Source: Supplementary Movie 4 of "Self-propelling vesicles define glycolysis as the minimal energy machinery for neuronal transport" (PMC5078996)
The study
The authors study the energy supply for fast axonal transport, the motor-driven movement of vesicles along microtubules in neurons. They ask what part the enzymes of glycolysis play in it, using vesicles purified from mouse brain and cultured neurons.

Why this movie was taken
It is one of a series in which glycolytic enzymes are silenced one at a time. Embryonic rat cortical neurons were electroporated with BDNF-mCherry, a cargo carried in secretory vesicles, and with siRNA, then grown in microfluidic chambers. Axons were filmed by spinning-disk confocal microscopy in the distal part of the microchannels, far from the cell bodies. Left panel: control siRNA (Si-CTRL). Right panel: siRNA against enolase (Si-ENO; ENO1 and ENO2 were targeted). BDNF-mCherry signal appears dark on a light background. Which end of each panel points to the cell body is not stated. Images were taken every 0.2 s for 30 s; the printed clock runs from 0 to 29 sec. Scale bar 5 µm.

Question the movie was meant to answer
How do BDNF-mCherry vesicles behave in axons treated with enolase siRNA compared with control axons?

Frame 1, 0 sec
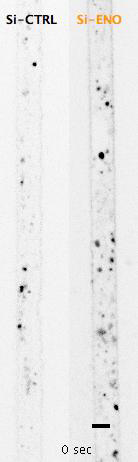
These axons carry BDNF, a neurotrophin packaged into secretory vesicles in the cell body, far from this distal stretch of microchannel. Kinesin moves such vesicles outward along microtubules, hydrolysing about one ATP per 8 nm step; dynein moves them back, with more variable steps and frequent backsteps (PMC6978368). In other cortical axons, moving BDNF vesicles average about 0.7 µm/s (PMC1180452), or 0.4 to 0.5 µm/s in another BDNF-mCherry study (PMC2776580), so 30 s is enough for one to cross 10 to 20 µm.

The experiment asks whether that ATP supply depends on enolase, which converts 2-phosphoglycerate to phosphoenolpyruvate. Enolase makes no ATP itself, but it feeds pyruvate kinase, which does, and so also the pyruvate that mitochondria burn. Silencing it could therefore affect either source.

At this starting moment both conditions have BDNF-mCherry in distal axons, so cargo had reached this region at some point before filming, though possibly before the knockdown took full effect. The vesicles lie scattered along the channels, from faint puncta to intense ones. The enolase-siRNA axons hold more puncta here, including one body over 1 µm across, probably clustered vesicles or a larger endolysosomal compartment. That could reflect stalled cargo, but equally more axons in the channel or higher expression. A single frame cannot tell moving vesicles from parked ones.

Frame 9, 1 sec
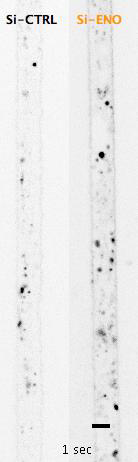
Motors in both conditions are already hauling BDNF vesicles. In the control axons, what looked like one punctum resolves into at least three: one stays almost in place, one slips about 2 µm along the channel, and a fainter one leaves the opposite way, covering nearly 4 µm. These speeds, roughly 1 to 3 µm/s, fit kinesin and dynein stepping, though the unknown polarity prevents assigning either motor. Separate vesicles passing or parked within the resolution limit explain this better than fission. Not all control cargo moves: the isolated bright vesicle and the dense cluster stay put, perhaps paused or anchored.

In the enolase-siRNA axons, one small vesicle leaves a group beyond the parked bright vesicle and runs over 4 µm away from the large body, near 3 µm/s, as fast as anything in the control so far. Enolase loss has therefore not abolished fast transport. A brighter member of that group slides about 1 µm the other way and blurs, a small punctum beside the large body shifts about 1.6 µm, and a vesicle farther along covers a similar distance. The large body and most bright vesicles hold position. Under 2 s is too short to separate reduced ATP supply from ordinary pausing.

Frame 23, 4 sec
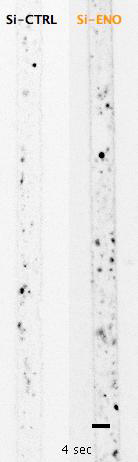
Fast transport continues in both conditions. In the control axons, a faint BDNF vesicle above the dense cluster probably travels about 6 to 7 µm away from it in 3 s, faster than 2 µm/s, although crowding makes its identity uncertain. A second vesicle runs a few micrometres the opposite way and disappears into the cluster, where it has probably paused or become unresolvable. The group farther along spreads out along the channel as its vesicles move independently, while the bright isolated vesicle stays parked.

In the enolase-siRNA axons, the small fast vesicle keeps going for another 7 µm at about 3 µm/s until it is lost near the end of the visible stretch, so at least one carrier here has a well-fuelled motor and an open track. Elsewhere movement is slower. The small neighbour of the large body stops, turns and comes back about 2 µm, so reversal also survives. A faint vesicle beside the bright parked one sets off by about 1.4 µm, and the bright one creeps about 0.6 µm. The largest body and most bright vesicles still hold position. Because the large body stays fixed, stage drift cannot explain the movements. Motors short of ATP could produce such creep, but so could opposing motors or tethering.

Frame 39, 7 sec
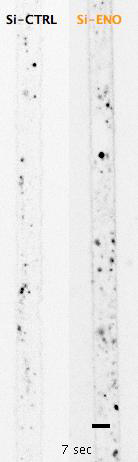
Control motors carry one vesicle right through stationary cargo. A faint BDNF vesicle joins a parked punctum, and a vesicle then emerges beyond it and continues the same way into the next bright spot, about 9 µm in 3 s if it is a single carrier. Separate tracks, or a neighbour taking over the run, are both possible. A vesicle also arrives fast beside the diffuse punctum in the last second. Farther along, a faint carrier moves about 2 µm one way and then reverses, as expected when kinesin and dynein share one cargo. The bright isolated vesicle and dense cluster stay largely parked.

Enolase-depleted axons also drive sustained directed runs, but mostly slower ones. The modest vesicle that left the parked bright one covers about 2.5 µm in 3 s without reversing, slow in the middle. The neighbour of the large body slides about 1.5 µm the same way, alongside the body. Beyond them, one vesicle travels about 4 µm toward the large body at 1.3 µm/s while another approaches it from the opposite side. Motors on these carriers evidently have usable ATP, perhaps from residual enolase, mitochondria or upstream glycolysis. The large body and most bright vesicles remain stationary.

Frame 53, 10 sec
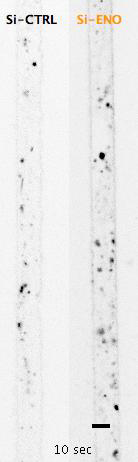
Control motors show how well transport is sustained when glycolysis is intact. The BDNF vesicle that appeared beside the diffuse punctum keeps going the same way, covering about 15 µm in 3 s at a nearly constant pace of roughly 5 µm/s, fast even for BDNF carriers. The steadiness suggests plentiful local ATP and an unobstructed track. Farther along, a vesicle separates from the spreading group and runs about 7 µm the same way at over 2 µm/s, leaving behind a drawn-out object about 3 µm long. That object stays while the vesicle moves on, so it is not motion blur but probably a tubular compartment or a row of unresolved vesicles. The bright isolated vesicle and dense cluster stay largely parked.

In the enolase-depleted axons, the earlier runner speeds up to about 3 µm/s and covers about 7 µm, dimming, probably as it leaves focus, but still traceable close to the large body. The neighbour that was sliding alongside the body now passes it and draws about 3 µm away. Farther on, another carrier advances about 4.5 µm the same way in steps. These motors can sustain runs, so enolase loss is no block. Most bright cargo nevertheless stays put, which reduced motor drive, tethering or cargo type could explain.

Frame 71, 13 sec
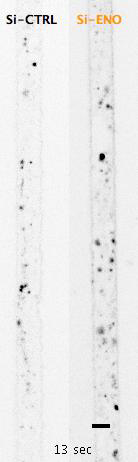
Control motors are now showing the other side of normal transport: stopping and reversing. The fast BDNF vesicle runs about 3.5 µm further, slows sharply within a second, then parks beside a bright stationary punctum, so the pace of about 5 µm/s was not limitless. Meanwhile another vesicle, at first nearly still, travels about 2 µm the opposite way, at just over 1 µm/s. Farther along, the vesicle that ran out of the group stops after another 2 µm and retraces about 1.5 µm, fitting a switch between kinesin- and dynein-led movement. The drawn-out object holds its place throughout, as a stationary compartment or vesicle row would.

In the enolase-depleted axons, the carrier that passed the large body keeps travelling away from it, about 3.5 µm at roughly 1 µm/s. The dim runner closes on the body and disappears beside it; within about a second a vesicle emerges on the far side and heads the same way, probably the same one having passed. Another carrier farther on pauses for about 2 s and then sets off again. The large body and most bright vesicles remain parked. Pausing occurs in both conditions, but the fastest run is the control's.

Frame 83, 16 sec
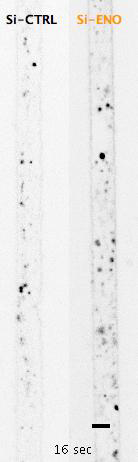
Control motors keep reversing cargo, but they also drive some of it slowly. The slower BDNF vesicle reaches the bright stationary punctum, passes it and emerges about 3.7 µm from its start, at roughly 1.5 µm/s, heading toward the diffuse punctum. The earlier fast carrier stays parked beside that punctum, so parked cargo need not block a neighbouring track. Farther along, the vesicle that had reversed wavers over about 1.5 µm, then commits to the return direction for nearly 3 µm. Beyond the parked cluster, a third creeps about 1 µm, so creep alone cannot diagnose enolase loss.

In the enolase-depleted axons, a vesicle from the group beside the parked bright one creeps about 1.8 µm toward the large body, speeding up at the end and brightening as it comes into focus. Beyond the body, the two carriers that came past it each travel about 3 µm further away, the trailing one at nearly 3 µm/s, and then stall within half a second of each other. Such bursts show usable ATP; the near-simultaneous stalls could be chance, a shared local obstacle or a dip in local supply. A punctum beside the large body flickers and jitters without travelling.

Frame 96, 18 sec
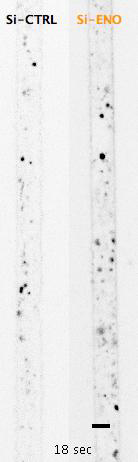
Control motors now drive cargo fast along the same stretch in a common direction. The vesicle that had reversed passes along the drawn-out object and reaches its far end, covering about 6.5 µm at 2.5 µm/s. Behind it, a second vesicle, almost still at first, accelerates to over 4 µm/s and covers about 6 µm the same way. Two carriers following each other here favour an open track running beside the object, whatever the object is. Meanwhile the slower vesicle that passed the bright punctum turns back about 1.5 µm and becomes unresolvable from it, which need not mean fusion; the combined spot begins to shift slightly.

In the enolase-depleted axons, the vesicle that had been creeping out of the group is released into a clearer run. It slides about 2 µm toward the large body, starting at nearly 2 µm/s, and slows within a second. A faint punctum stays near its starting point, probably a neighbour it has uncovered. Its motors therefore have ATP and a usable track. Beyond the large body, one of the two stalled carriers edges on about 1 µm while the other stays parked. The large body and the other bright vesicles do not travel.

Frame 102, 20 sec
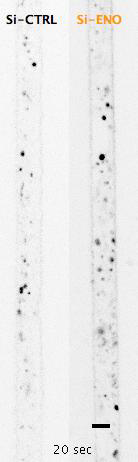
Control motors set two parked vesicles going in opposite directions while a third runs between them. The small BDNF vesicle beside the bright punctum starts still, then accelerates away for about 3.5 µm, reaching roughly 4 to 5 µm/s, so a paused carrier can regain high speed almost at once. The bright punctum itself moves about 1.5 µm the opposite way, speeding up gradually. The vesicle that came along the beaded row leaves its end and covers about 3 µm in that direction, near 2.5 µm/s, so cargo does travel past the row rather than ending in it. A fourth, still fast, reaches the row from the other end and stops there. Opposite departures rule out drift and fit independent kinesin- and dynein-led runs.

In the enolase-depleted axons, the released bright vesicle creeps only about 0.7 µm further toward the large body, so it has not fully parked. Beyond the body, the farther of the two carriers advances about 1.5 µm away from it while the nearer one stays still. Most other cargo stays put, so the contrast persists, though tethering remains possible.

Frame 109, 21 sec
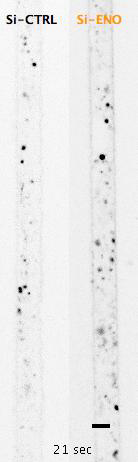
Control motors keep all three recent departures going, each at its own pace. The vesicle that left the beaded row holds about 1.5 µm/s for some 2 µm, and the bright punctum follows the same way for about 1.5 µm, slowing from roughly 1.6 to 1 µm/s. The trailing vesicle is closing on the bright one, so each carrier's own motors set its speed. The small vesicle travelling the opposite way drops from its earlier 4 to 5 µm/s to about 2, then below 1, within 1.4 s. With neighbours still running, a local obstacle, motor detachment or a tug between motors explains this better than a general ATP shortage. A faint vesicle also moves unevenly for about 3 µm toward the bright punctum.

In the enolase-depleted axons, the released bright vesicle again creeps about 1 µm toward the large body, and a faint neighbour of that body shifts slightly. Creep recurs here without developing into a fast run, consistent with weak motor drive, though drag or partial tethering could look the same.

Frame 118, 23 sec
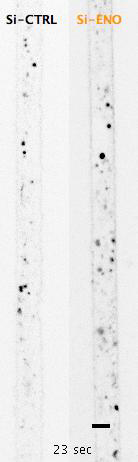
The two vesicles travelling in file in the control axons settle to a common pace. The trailing BDNF vesicle starts near 2 µm/s and slows below 1 µm/s, covering about 2.6 µm. The bright leader speeds up slightly, for about 1.1 µm, so their gap shrinks from nearly 4 to 2.5 µm and then holds. Crowding on a shared track could explain this, but so could coincidence, since the trailer also shifts sideways. A faint vesicle runs about 3.6 µm toward them at about 2 µm/s, and in the last half-second another emerges beside the isolated bright vesicle and heads the same way at about 5 µm/s. The small vesicle that braked earlier now seems to be parked while these others run, which favours a local cause for its stop.

In the enolase-depleted axons, the released bright vesicle creeps another 1.5 µm toward the large body, so its halting advance is persistent. The two carriers beyond the body both advance about 1.5 µm further away, the nearer one after about 7 s of standing still, so its stall was a pause. A punctum beside the body edges toward it and then jumps back nearly 2 µm, but it only jitters around one place, which a tethered vesicle could do without motor switching. Most bright cargo stays put.

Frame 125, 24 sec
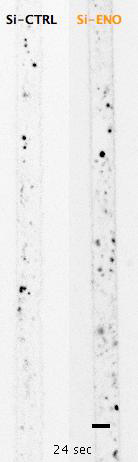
Control motors are carrying cargo past cargo in opposite directions without a jam. The two BDNF vesicles in file both advance about 1.5 µm at just over 1 µm/s, keeping their gap near 2.5 µm. This lasting match makes coincidence less likely, though linkage, crowding or similar motor drive could all explain it. Meanwhile a faint vesicle running the other way covers about 3 µm, quickening as it passes the leader, which does not stop. Separate microtubules, or different lanes on one, would allow this. The fast newcomer near the isolated bright vesicle covers about 3 µm more and then fades beside the diffuse punctum. A second faint vesicle waits behind the trailer, then departs about 1.3 µm oppositely.

In the enolase-depleted axons, the released bright vesicle advances another 1.4 µm at about 1 µm/s, now steadily and close to the pace of the control pair. The two carriers beyond the large body keep travelling away from it, by about 1.3 and 1.6 µm, also near 1 µm/s. At this pace the two conditions look alike, which tempers a reading of general weak drive; what the knockdown lacks at this moment is a run as fast as the control newcomer's. The large body shifts slightly, under 1 µm, and most bright cargo stays parked.

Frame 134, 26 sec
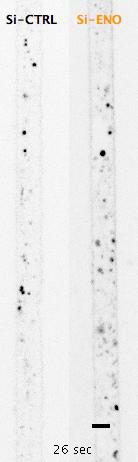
Control vesicles that had been travelling in file now separate, because the motors on one reverse while those on the other keep going. The leading BDNF vesicle advances about 1.4 µm at roughly 0.8 µm/s. The trailer gains only about 0.5 µm, stalls, then runs back about 1.4 µm at nearly 2 µm/s and stops, opening their gap from under 3 to about 5 µm. This weakens the case for linkage; similar motor drive or temporary crowding fits better. A faint vesicle running the opposite way appears to pass the trailer at about 2.5 µm/s just before the reversal. A brush between them could have triggered it, but a spontaneous kinesin–dynein switch would look the same.

In the enolase-depleted axons, fast runs reappear on faint cargo. One faint vesicle crosses about 5 µm near 3 µm/s in the stretch beyond the group, heading toward it, before it is lost. Another leaves a parked vesicle well past the large body and covers about 3 µm at over 2 µm/s. The two slower carriers beyond the body advance about 2 and 1 µm, and the released bright vesicle slows, creeping only about 0.5 µm. So some motors here still reach control-like speed, while most bright cargo stays parked; cargo size or tethering may matter as much as ATP.

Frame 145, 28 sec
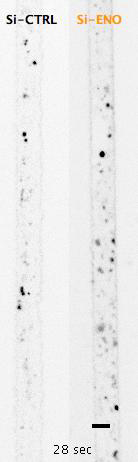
The control trailer switches direction again: after its brief run back, this BDNF vesicle stops and then resumes its original heading, covering about 3 µm. It starts near 2.5 µm/s, slows below 1 µm/s, then speeds up again, while the leader halts its advance and slips back roughly 0.4 µm. Their gap collapses from 5 to under 2 µm without contact, so the reversal was a short excursion, and the changing gap further weakens the case for physical linkage. The faint vesicle leaving the trailer the other way covers about 2.3 µm, first near 3 µm/s and then below 1. The isolated bright vesicle, long parked, shifts about 0.6 µm late on, so it was probably never permanently anchored.

In the enolase-depleted axons, the faint vesicle that left its parked neighbour keeps running away from the large body, covering about 6 µm at nearly 3 µm/s without a pause. The released bright vesicle creeps another 1 µm toward the body, and a faint neighbour on the far side moves about 1.5 µm away from it. The two slower carriers beyond advance 1 to 2 µm. Enolase loss thus leaves at least one motor set able to sustain a fast, long run, but most bright cargo stays put; reduced ATP supply could still explain that, though tethering remains possible.

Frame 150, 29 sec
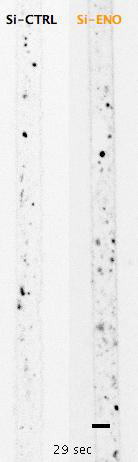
Control motors can still launch a long run in the final second. A faint BDNF vesicle beside the beaded row accelerates from about 1 to 5 µm/s and covers about 3.7 µm, sharpening as it goes, probably because it moves into focus. Another faint vesicle appears to break away the same way and run about 3 µm toward the row, though crowding blurs its identity. The trailer travels oppositely, about 1 µm, until it overlaps the stationary leader. The two may lie on adjacent tracks, so overlap need not mean docking or fusion. The isolated bright vesicle slips back about 0.6 µm to where it started, so its excursion was a brief tug rather than a departure.

In the enolase-depleted axons, the faint fast vesicle covers another 2.5 µm in this second, while the released bright vesicle and the carriers beyond the large body shift only about 0.3 to 0.5 µm, and the body stays put. Across these 30 s, enolase loss leaves motors capable of moving, reversing and sometimes running fast over long distances, but moving vesicles are a smaller share and speeds above 2 µm/s are rarer than in controls. That fits limited glycolytic ATP supply. With one channel per condition and no ATP measurement, it cannot exclude tethering, differences in cargo type or the greater crowding of the enolase-siRNA channel.

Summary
Kinesin and dynein carry BDNF vesicles both ways along axonal microtubules, spending ATP as they step. In controls, vesicles were already moving in both directions by 1 s. One covered about 15 µm between 7 and 10 s, at roughly 5 µm/s, then parked by 13 s. Another ran out past the beaded row (7–12 s), reversed and ran back along it (16–20 s), then followed a bright vesicle, with a second brief reversal at 26 s. Fast runs were still starting at 29 s, while the dense cluster stayed largely parked, so pausing is normal here.

In the enolase-siRNA axons, the large body and most bright cargo stayed near their starting places, but transport was not abolished. One small vesicle ran about 12 µm in the first 4 s at 3 µm/s, and another ran about 11 µm near 3 µm/s at the end. More typical were long, slow, interrupted journeys: one vesicle passed the large body and covered about 20 µm at under 1 µm/s, a second probably did the same, and a bright one left its group and covered about 7.5 µm between 16 and 29 s. Probably less glycolytic ATP reached the motors, but ATP was not measured.

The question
BDNF vesicles in enolase-siRNA axons still move, pause, reverse and sometimes run fast, but less often and more slowly. Tracked vesicles moved faster than 1 µm/s for about 10% of the time in controls and 5% with enolase siRNA; above 2 µm/s this was about 3% against 1% or less, and roughly 27% against 13% of vesicle time showed clear movement. The fast tail shrinks, with the quickest tenth of movement above about 2.1–2.5 µm/s in controls but only 1.6–1.7 µm/s here. A control channel filmed in the same series gave control-like movement shares. The movie answers the question partly: it supports slower, rarer transport, not a block. One channel per condition, unequal crowding and brightness, unknown polarity, unverified knockdown and no ATP readout prevent a firm rate or cause. Kymographs from many axons would be needed.

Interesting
First, enolase-depleted cargo is uneven: a few faint vesicles run at 3 µm/s (0–4 s, 26–29 s) while others travel far but slowly and bright cargo barely moves. Residual enolase, upstream glycolysis or mitochondria could power the runs, and drag or tethering could hold the rest. I am confident of the movement, not the cause. Vesicle-targeted ATP sensors, oligomycin and siRNA-resistant enolase could separate these.

Second, control vesicles brake or reverse while neighbours keep running (21–28 s). This suggests local control by obstacles or motor switching rather than axon-wide ATP. I am fairly sure of the behaviour, less of the explanation. Imaging cargo with labelled microtubules and mitochondria, and perturbing motor adaptors, would test it.

Third, a beaded row persists in controls from about 10 s, and vesicles travel along it in both directions (8–10 s, 16–20 s) or stop at it (20 s). That favours a shared track beside it, but a holding site or a tubular compartment remains possible. Confidence is low, because crowding hides identities. Super-resolution imaging with microtubule and endolysosomal markers, plus photoactivation of single carriers, would help.

